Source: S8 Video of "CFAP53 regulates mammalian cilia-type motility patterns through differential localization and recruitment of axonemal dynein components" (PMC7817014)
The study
The authors use mutant mice to ask how proteins of the cilium, including the axonemal dynein heavy chain DNAH9 (part of the outer dynein arm motors), contribute to motility in different types of cilia, such as those of the embryonic node, trachea and brain ventricles.

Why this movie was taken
It shows tracheal cilia from a Dnah9-/- mouse (CRISPR-Cas9 knockout lacking exon 30); a separate movie shows the wild-type control. Trachea was placed in HEPES-buffered DMEM and ciliary motion was filmed at 25°C with a high-speed CMOS camera. Single greyscale panel; no fluorescent marker is described for this movie, and the exact optical mode is not stated. The caption gives 200 frames per second, played at 20 frames per second (10 times slower than real time); the general methods instead give 500 frames per second for tracheal cilia. The file has 100 frames, about 0.5 s at the caption's rate. No clock or scale bar is visible in the frames supplied.

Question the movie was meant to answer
What is the motility of tracheal cilia like in a mouse without DNAH9?

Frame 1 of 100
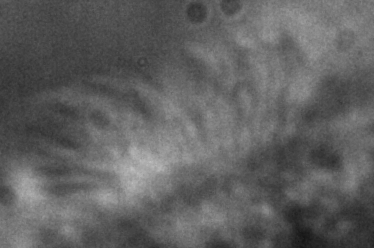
The subject is the airway lining of a Dnah9-/- mouse, where multiciliated cells carry dense tufts of motile cilia on their apical surface. The cells still build cilia: long, curved shafts fan out from the rounded epithelial edge into the medium, many bowed the same way on the nearer tuft, while the cell bodies lie below as a blurred mass.

Each such cilium normally has a 9+2 axoneme. Dynein arms on the outer doublets use ATP to slide neighbouring doublets, and linkages turn that sliding into bending. Inner arms mainly shape the bend, while outer arms supply much of the power and speed. In human airway cilia, DNAH5 runs along the whole outer-arm row, with DNAH9 in the distal part and DNAH11 in the proximal part (PMC9210797). Losing DNAH9 could therefore stop the beat, slow it, or weaken bending near the tips, depending on what the remaining motors can do.

A still frame cannot separate these outcomes. The shared curvature could be one phase of a coordinated beat or the resting posture of stiff cilia. The test is whether the shafts reverse their bend during the clip, about 0.5 s at the caption's rate. The round marks beyond the tips cannot report flow: they sit in the optical path, since the same pattern appears in the study's wild-type tracheal film.

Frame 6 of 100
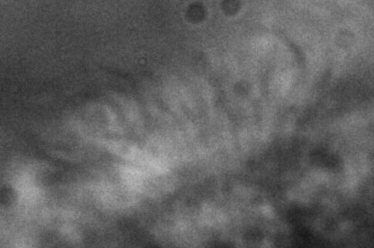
The cilia are beating, so losing DNAH9 has not paralysed them, and the shared curvature in the first note was a phase of the beat, not the posture of stiff shafts. On the nearer tuft, the outstretched shafts hold almost the same pose for a frame or two, then draw back toward the cell and become short and curled within about 25 ms at the caption's rate. Shafts on the farther part of the fringe change angle meanwhile, some leaning toward the nearer tuft and one at the far edge bowing away. The cell bodies stay put, so the axonemes are bending themselves.

The brief hold followed by a curled return would fit the end of an effective stroke and the start of recovery, but bending out of focus could also shorten the shafts. DNAH5, other heavy chains and the inner arms probably drive the sliding. The interval is too brief to judge the beat rate, and no free particle shows what the fluid does.

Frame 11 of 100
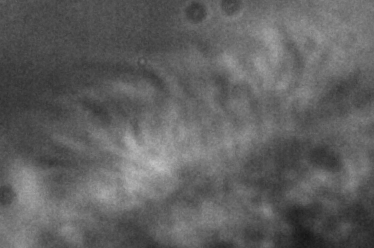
The near-tuft cilia have turned and begin to swing back, bases first, so the mutant axonemes reverse their bend as an active beat requires. Over about 25 ms at the caption's rate, shafts just beyond the tuft turn from strongly slanted to near upright at their lower parts, while their outer ends stay folded toward the near side. One of them forms a long arch, steep below and almost parallel to the epithelium at its outer end, and the short curls beneath open into separate shafts. Dynein activity has probably switched to the opposing set of doublets near the base, with the remaining outer and inner arms sharing the sliding. Curvature reaching far along the arch shows the outer part is not held straight, though drag or elastic recoil could bend it passively.

The outstretched pose of the first frame has not returned, so this is a turn within one beat, not a whole cycle. The bowed shaft at the far edge barely moves meanwhile, so cilia along the fringe differ in phase or amplitude.

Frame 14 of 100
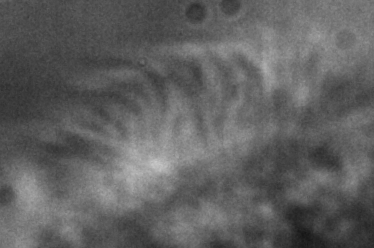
The mutant cilia now come into register as the backward turn spreads along the fringe, with neighbouring shafts bending the same way and differing a little in phase. Over about 15 ms at the caption's rate, the shafts just beyond the near tuft reach upright or tip slightly past it. The cilia farther along then steepen at their bases from leaning toward the near tuft, while their outer ends stay folded toward it, leaving a row of nested arches in place of the mixed angles seen before.

Because the shafts nearer the tuft turned first, this looks like a metachronal delay, in which moving fluid probably couples cilia whose motors each drive their own beat. The remaining dyneins therefore support enough regular bending for local coordination, although shafts entering the focal plane could exaggerate the order.

The bowed shaft at the far edge, which I described as barely moving, has now swung away or left focus, so it was probably out of step and not weak.

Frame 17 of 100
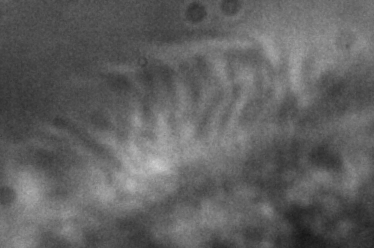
The mutant cilia are now swinging back from their bowed pose, and their bases lead. Over about 15 ms at the caption's rate, the lower parts of the arched shafts tilt progressively away from the near tuft while their outer ends still bend toward it, so the crowns of the arches shift outward along the fringe. The near tuft turns the same way: its lowest shafts rise from nearly flat to oblique, and those beside them stand more upright.

A base that reverses before its tip fits a new bend starting proximally and travelling outward, probably as dynein activity switches between doublet sets near the base first. That is typical of a recovery stroke, though the direction of the effective stroke is unproven. The trailing tips may be dragged by fluid or still actively bent. Healthy cilia trail their tips too, so this lag alone does not show a distal deficit from losing DNAH9; the wild-type control would be needed.

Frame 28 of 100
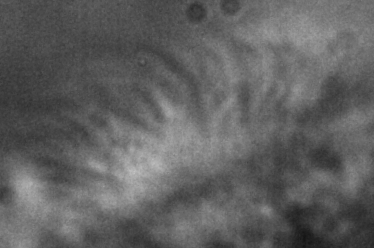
The Dnah9-/- cilia complete the backward swing and start sweeping toward the near tuft again. Over the first 30 ms or so at the caption's rate, shafts farther along the fringe lean farther away at their bases while their outer parts fold into tight hooks. The hooks then open into broad nested arches as the shafts begin to bow back. The bend has probably travelled outward and straightened near the tip as dynein activity switched sides.

The shafts just beyond the near tuft swing forward while those farther along are still hooked, the same order as in the backward turn, which strengthens the case for metachronal coupling. The nested arches resemble those near frame 14 but belong to the opposite half of the beat: bases were then swinging away and now swing back. No earlier pose has yet returned, so one beat lasts at least about 27 frames, at most about 7 per second (18 at the methods' 500 frames per second).

The hooks show that the distal axoneme can curve strongly without DNAH9, though fluid drag may contribute and a subtler distal weakness remains possible.

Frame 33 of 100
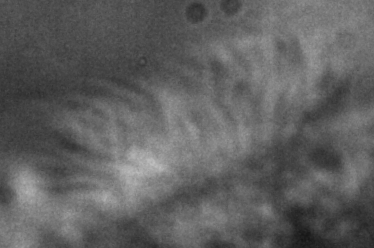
The Dnah9-/- cilia carry the forward sweep through, fastest in the middle of the fringe. In about 25 ms at the caption's rate, shafts there pass from leaning slightly away to leaning some 30 degrees toward the near tuft. The near-tuft cilia finish first: their broad arch drops closer to the cells, and the lowest shafts flatten almost parallel to the epithelium, as at the start of the clip. The shafts just beyond have already begun to steepen at their bases, so the phase delay persists.

This is the first complete beat: the poses of the first few frames return about 31 frames later in the near tuft and farther along alike. That makes about 6.5 beats per second, or 16 at the methods' 500 frames per second. Mouse airway cilia at room temperature beat at about 14 per second in other work (PMC9178357), so the higher rate would be ordinary and the lower one slow. The surviving dyneins repeat both waveform and rhythm.

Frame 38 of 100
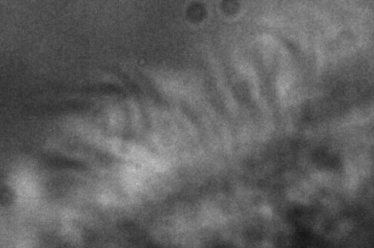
The forward sweep now passes along the fringe, so the Dnah9-/- cilia are beating as a travelling wave. Over about 25 ms at the caption's rate, the shafts just beyond the near tuft fold over it, their outer parts becoming long and nearly parallel to the epithelium. Mid-fringe shafts hold near the end of their sweep, and those beyond them tilt steadily toward the near tuft, so all line up as a slanted, evenly spaced row. Beneath the folded shafts, some near-tuft cilia already stand short and upright, probably in their return swing, much as they did one beat earlier near frame 7.

The phase therefore moves away from the near tuft while each shaft sweeps toward it. If that sweep is the effective stroke, the wave is antiplectic, running against the stroke (PMC9680496); if it is recovery, the label reverses. Fluid coupling probably sets the delay, with the remaining dyneins powering each beat.

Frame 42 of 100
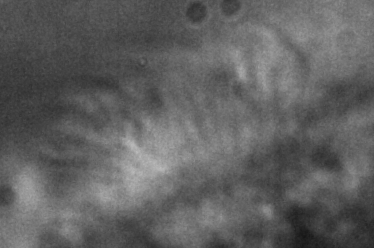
The wave of bending keeps moving away from the near tuft, so the Dnah9-/- cilia beyond it now reach the end of their sweep. Over about 20 ms at the caption's rate, the slanted row in the middle of the fringe loses its crisp spacing, and a faint band spreads above it toward the near tuft, probably long shafts folded over slightly out of focus. At the far edge, the outer arch broadens: its lower part bulges away from the near tuft while its outer end still bends toward it. That matches the base-first reversal seen before and again argues for a bend starting near the base.

The near tuft stays mixed. Its folded shafts shorten and blur, and oblique shafts replace the short upright ones, so my reading of those as a return swing is uncertain; overlapping cilia could explain both. This disorder does not by itself indicate weaker motors.

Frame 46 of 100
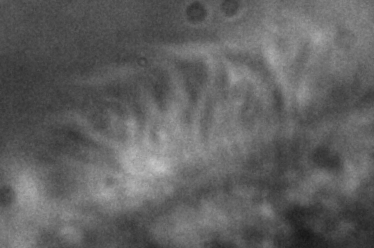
The Dnah9-/- cilia in the middle of the fringe now enter their backward swing, bases first again. In about 15-20 ms at the caption's rate, their lower shafts pass from leaning toward the near tuft to upright, and some tip slightly away, while their outer ends stay folded toward it as hooks. The faint band above now joins the upright shafts, which supports the earlier reading of it as their folded ends. Near-tuft shafts also rise from nearly flat to oblique.

The same turn passed through this part of the fringe near frame 15, about 31 frames ago, supporting about 6.5 beats per second. The surviving dyneins keep a regular schedule, without obvious loss of rhythm or shape.

The outermost arch breaks up, and some shafts there already lean away from the near tuft. The far edge is out of step with the middle, but from shape alone it could be ahead or behind, so whether one wave spans the whole fringe is unsettled.

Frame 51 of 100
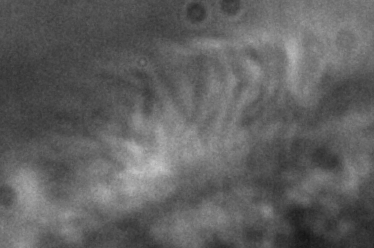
The Dnah9-/- cilia in the far half of the fringe complete their backward swing, and the bend probably runs out toward their tips. Over about 25 ms at the caption's rate, their lower shafts go from near upright to leaning away from the near tuft, while the broad fold above shrinks to a small, tight hook still pointing toward it. A fold that shrinks as it moves outward fits sliding that switches sides near the base first and reaches the distal axoneme last. Tilting out of focus could also shorten the hook.

The nearer cilia meanwhile open into long, low arcs toward the near side, starting the next forward sweep before their neighbours unhook. That order was seen near frame 28, so the phase delay survives another cycle. At the far edge, separate slanted shafts give way to one upright bundle, so those cilia have come into line, though blur hides their direction.

The surviving dyneins still drive strong distal bending, but force and flow remain unmeasured.

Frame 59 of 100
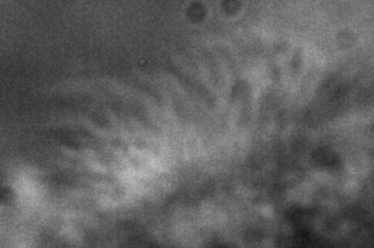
The Dnah9-/- cilia in the middle of the fringe now make their forward sweep, and it is the quicker part of their beat. Shafts that leaned away with hooked ends first bow into nested C-shapes. Within the next 25 ms or so at the caption's rate, they swing up through upright and toward the near tuft as open arcs. Their last backward swing took roughly 90 ms and the forward sweep before it about 60 ms, so the forward sweep is probably the effective stroke, though its extended shafts and speed do not prove thrust. If so, the remaining dyneins still produce an unequal two-phase beat without DNAH9. In the far half of the fringe the two halves are more nearly equal, so the inequality is not uniform.

Near-tuft shafts separate into a low fan pointing the same way, joining their neighbours in one graded array. At the far edge, the upright bundle shortens, then splays or leaves focus. The C-shapes and arcs are those of frames 24-28, again about 31 frames on, so the rhythm holds at about 6.5 beats per second.

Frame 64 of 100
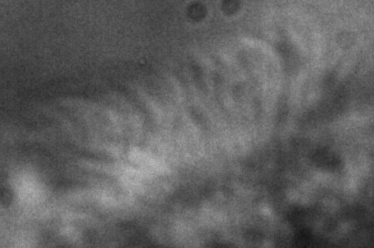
The Dnah9-/- cilia carry the forward sweep to its end, again with the near tuft ahead of its neighbours. Over about 25 ms at the caption's rate, the near tuft's long arcs sink toward the epithelium and merge into a low fan. Mid-fringe shafts lean after them as a slanted, closely spaced row. At the far edge, splayed shafts tilt the same way, then form a broad arch whose crown faces the near tuft while its lower part bulges away, the shape seen before earlier base-first reversals.

The graded delay supports local coupling, probably through moving fluid, with the remaining dyneins bending each axoneme.

The near tuft, the mid-fringe row and the far-edge arch all return to their shapes near frame 33, about 31 frames on, so one rhythm of about 6.5 beats per second serves the whole fringe. In the study's wild-type tracheal film, labelled with the same frame rate, shafts near the base repeat about every 33-38 frames, so this field is not beating more slowly than that one.

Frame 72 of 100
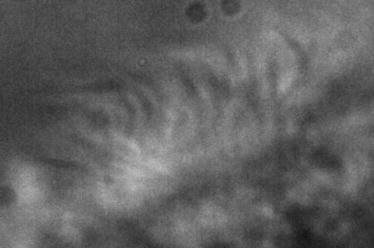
The Dnah9-/- cilia turn from the end of the forward sweep into the backward swing, and once more their bases lead. Over about 40 ms at the caption's rate, the near tuft's low fan holds briefly, then its shafts rise to oblique. The shafts between it and the mid-fringe become nested arcs, upright below with their outer ends still pointing the old way. The mid-fringe slanted row follows, steepening at its base while a faint band of folded ends returns above it. At the far edge, the arch narrows but persists, with a short upright bundle appearing beneath it, so those cilia are still out of step.

The surviving dyneins probably switch doublet sets near the base while the distal bend persists, either actively or through drag. The same turn, with the same far-edge arch, was seen near frames 40-42 and 9-11, so the third beat keeps the rhythm of about 6.5 per second, or 16 at the methods' 500 frames per second. Its regular repetition argues against a failing or erratic axoneme.

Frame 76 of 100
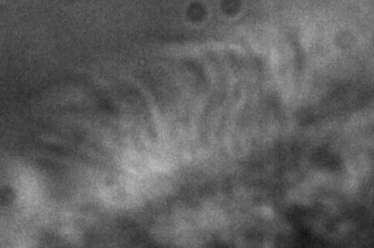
The Dnah9-/- cilia in the middle of the fringe carry their backward swing forward, with old and new bends now apparently sharing the same axonemes. Over about 20 ms at the caption's rate, their lower shafts go from near upright to leaning away from the near tuft, and some become gently S-shaped. The band of folded outer parts sharpens, and its crown moves away from the near tuft while its ends still point toward it. A new bend near the base has probably formed before the previous one left the tip, as the surviving dyneins switch sides progressively along the shaft; overlapping cilia could also mimic an S.

Nearer the tuft, the nested arcs give way to steeper shafts with folded ends, and the lowest shafts spread into an oblique fan. In the far half the bases swing away almost in step with the middle, while at the edge the old arch shrinks and the bundle beside it leans in at its outer end. Distal curvature persists without DNAH9, but whether it is active or drag-driven is unresolved.

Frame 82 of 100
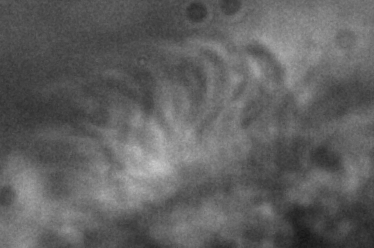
The Dnah9-/- cilia in the middle of the fringe complete the backward swing as the bend probably moves outward into their distal halves. Over about 30 ms at the caption's rate, their lower shafts lean farther from the near tuft, and the faint folded band resolves into nested C-shapes with tips still pointing toward it. This supports the earlier reading of that band as folded ends, though sharper focus may help.

The far half does the same: its shafts lean away at the base and a crisp, hooked arch forms with its outer end folded toward the near tuft, as it did near frames 49-52. That hook belongs to the backward swing, so the far half moves with the middle here. Near-tuft shafts spread into low forward arcs, again ahead of the middle.

The C-shapes and the far hook have returned about 31 frames after frame 51, and the C-shapes first appeared near frame 20, so a third beat repeats both rhythm and waveform with the surviving dyneins.

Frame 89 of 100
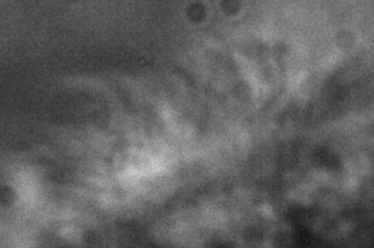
The Dnah9-/- cilia in the middle of the fringe now make their forward sweep, and again it begins more abruptly than the swing it follows. In about 25-35 ms at the caption's rate, their nested C-shapes open into long, shallow arcs and pass through upright toward the near tuft, blurring as they go. The backward swing before it took about 90 ms, so the surviving dyneins still power an unequal two-phase stroke, probably effective then recovery.

The near tuft is ahead as before: its low arcs sink toward the epithelium and blur, while shafts just beyond fold over as a broad arch. In the far half the crisp hook breaks up a few frames later than the middle unhooks, and upright bundles form whose outer ends tilt toward the near tuft, probably the start of the forward sweep there.

The same sequence ran near frames 24-28 and 54-58, so all parts of the fringe still keep a beat of about 31 frames.

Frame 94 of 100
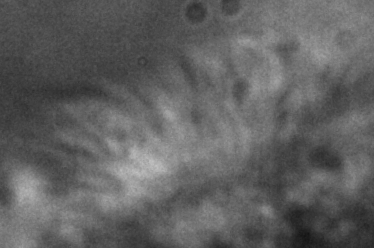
The Dnah9-/- cilia next to the near tuft finish their forward sweep quickly and pause near the turn. Their broad arch flattens toward the epithelium within about 5-10 ms at the caption's rate, then gives way to a low fan of separate oblique shafts. Over the last 10 ms or so, some become shallow nested arcs, slightly steeper below with outer ends still pointing forward. This may be the start of another base-first reversal as the surviving dyneins switch sides, though overlapping shafts could mimic it. Mid-fringe shafts remain behind, still swinging toward the near tuft as a clearer slanted row.

At the far edge, the tilting bundle does complete a forward sweep, as suspected: it becomes a curved arch within about 10 ms, then broadens, its lower part bulging away from the near tuft. That arch was last in this shape near frames 63-65, and before that near 32-34, so the far edge keeps the same period of about 31 frames as the rest, at its own phase.

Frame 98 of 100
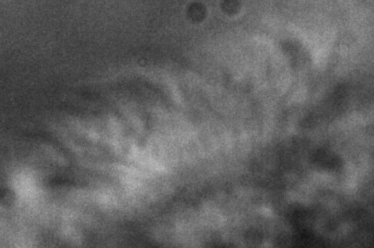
The Dnah9-/- cilia reach the end of another forward sweep and begin turning back, still one group after the next. Over about 20 ms at the caption's rate, near-tuft shafts steepen at their bases while their outer ends stay forward, supporting the reversal I suspected. Just beyond, a long shaft that slanted almost straight bows into a broad arch, steep below with its outer end folded nearly parallel to the epithelium. At the far edge the arch widens and its lower part bulges farther away from the near tuft. The surviving dyneins have probably switched sides near the base while the older bend persists distally.

As the clip closes, tracheal cilia without DNAH9 remain motile, rhythmic and locally coordinated, with strong distal curvature. In people lacking DNAH9, airway cilia also keep beating, with subtle distal defects. Such a deficit, a modest slowing or weaker flow could be missed here without the wild-type control.

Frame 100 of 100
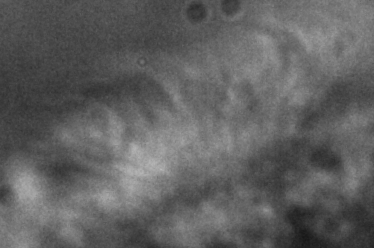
The Dnah9-/- cilia continue into the backward swing during the last 10 ms at the caption's rate. Near-tuft shafts steepen and draw in, their outer ends becoming compact forward hooks, while the lowest outstretched shafts withdraw from the near side. Just beyond, the broad arch keeps its sloping lower part, but its folded outer end fades, either as the bend moves toward the tip or because the end leaves focus. The far-edge arch breaks up, and its dark hollow fills with slanted shafts, as after earlier arches.

The clip therefore ends in mid-cycle, with the surviving dyneins probably still driving a base-first reversal. DNAH5 and the inner arms presumably supply much of that force, perhaps with another heavy chain such as DNAH11 helping to fill the outer arms. Tracheal cilia thus do not need DNAH9 to beat, although this clip cannot show whether it adds speed or force, or matters more in other cilia, such as those of the node.

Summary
Airway multiciliated cells move fluid with motile cilia, in which dyneins slide axonemal doublets and linkages turn sliding into bending. In this Dnah9-/- trachea, the near-tuft cilia drew back and curled within the first 25 ms (caption's rate, used throughout), then swung back with their bases leading. By 65-80 ms the turn had spread along the fringe as nested arches, and a forward sweep followed near 130-175 ms.

The cycle repeated to the end of the clip (495 ms), about three beats. Every part of the fringe returned to its pose after about 30-32 frames (155 ms), or 6.5 beats per second, 16 at the methods' 500 frames per second. Mid-fringe shafts leaned farthest away under hooked ends near 115, 265 and 410 ms, with a forward sweep after each. Shafts just beyond the near tuft led the mid-fringe by about 35 ms; the far half followed within about 5 ms, and the far edge kept the same period out of step. The surviving outer-arm heavy chains and inner arms probably drove this beat. The clip ended in mid-cycle.

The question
The movie answers most of it. Tracheal cilia without DNAH9 are clearly motile: they bend and reverse repeatedly, with a regular rhythm, a repeated waveform, strong distal curvature and local coordination. Frames 5-24 show a base-first backward swing; frames 24-36, a forward sweep; frames 20, 51 and 82, nearly the same hooked pose one beat apart; frames 33 and 64, the end of the sweep. I saw no paralysed or erratic shafts, though blur could hide a few.

In the study's wild-type tracheal film, labelled with the same frame rate, shafts near the base repeat about every 33-38 frames, so this mutant field is not slower. That is one field of each genotype. The true frame rate is uncertain: mouse airway cilia at room temperature beat at about 14 per second elsewhere (PMC9178357), nearer the 500 frames per second reading. Flow cannot be measured, because the round marks beyond the tips lie in the optical path, so weaker force could be missed.

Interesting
1. Outer shafts fold into hooks and C-shapes (frames 20, 51, 82). DNAH9 lies distally in airway cilia, and its loss impairs distal bending in people (PMC7810879); in Dnah9 knock-down mice, tracheal cilia had strongly curved distal ends and nasal cilia beat more slowly (PMC9210797). The hooks could therefore be active bending by other motors, or a softer tip folded by drag. Strong curvature is fairly certain; its cause is not. Test: trace curvature against wild type at several viscosities, and localise DNAH5 and DNAH11 along mutant axonemes.

2. Shafts near the tuft lead the mid-fringe by about a quarter of a beat, while the lower shafts at the far edge are about half a beat out of step, yet all share one period. Cells are probably coupled well enough to keep a common rate. I am confident of the shared period, moderately of the delay, less of the cause, because shafts enter and leave focus. Test: map phase and frequency from above in both genotypes, varying viscosity.

3. In the mid-fringe the forward sweep (about 55-70 ms) is faster than the backward swing (about 85-95 ms), suggesting that an effective-recovery asymmetry survives. The ratio does not depend on frame rate, but the far half does not show it consistently, and thrust is unproven. Test: track single cilia together with free beads.

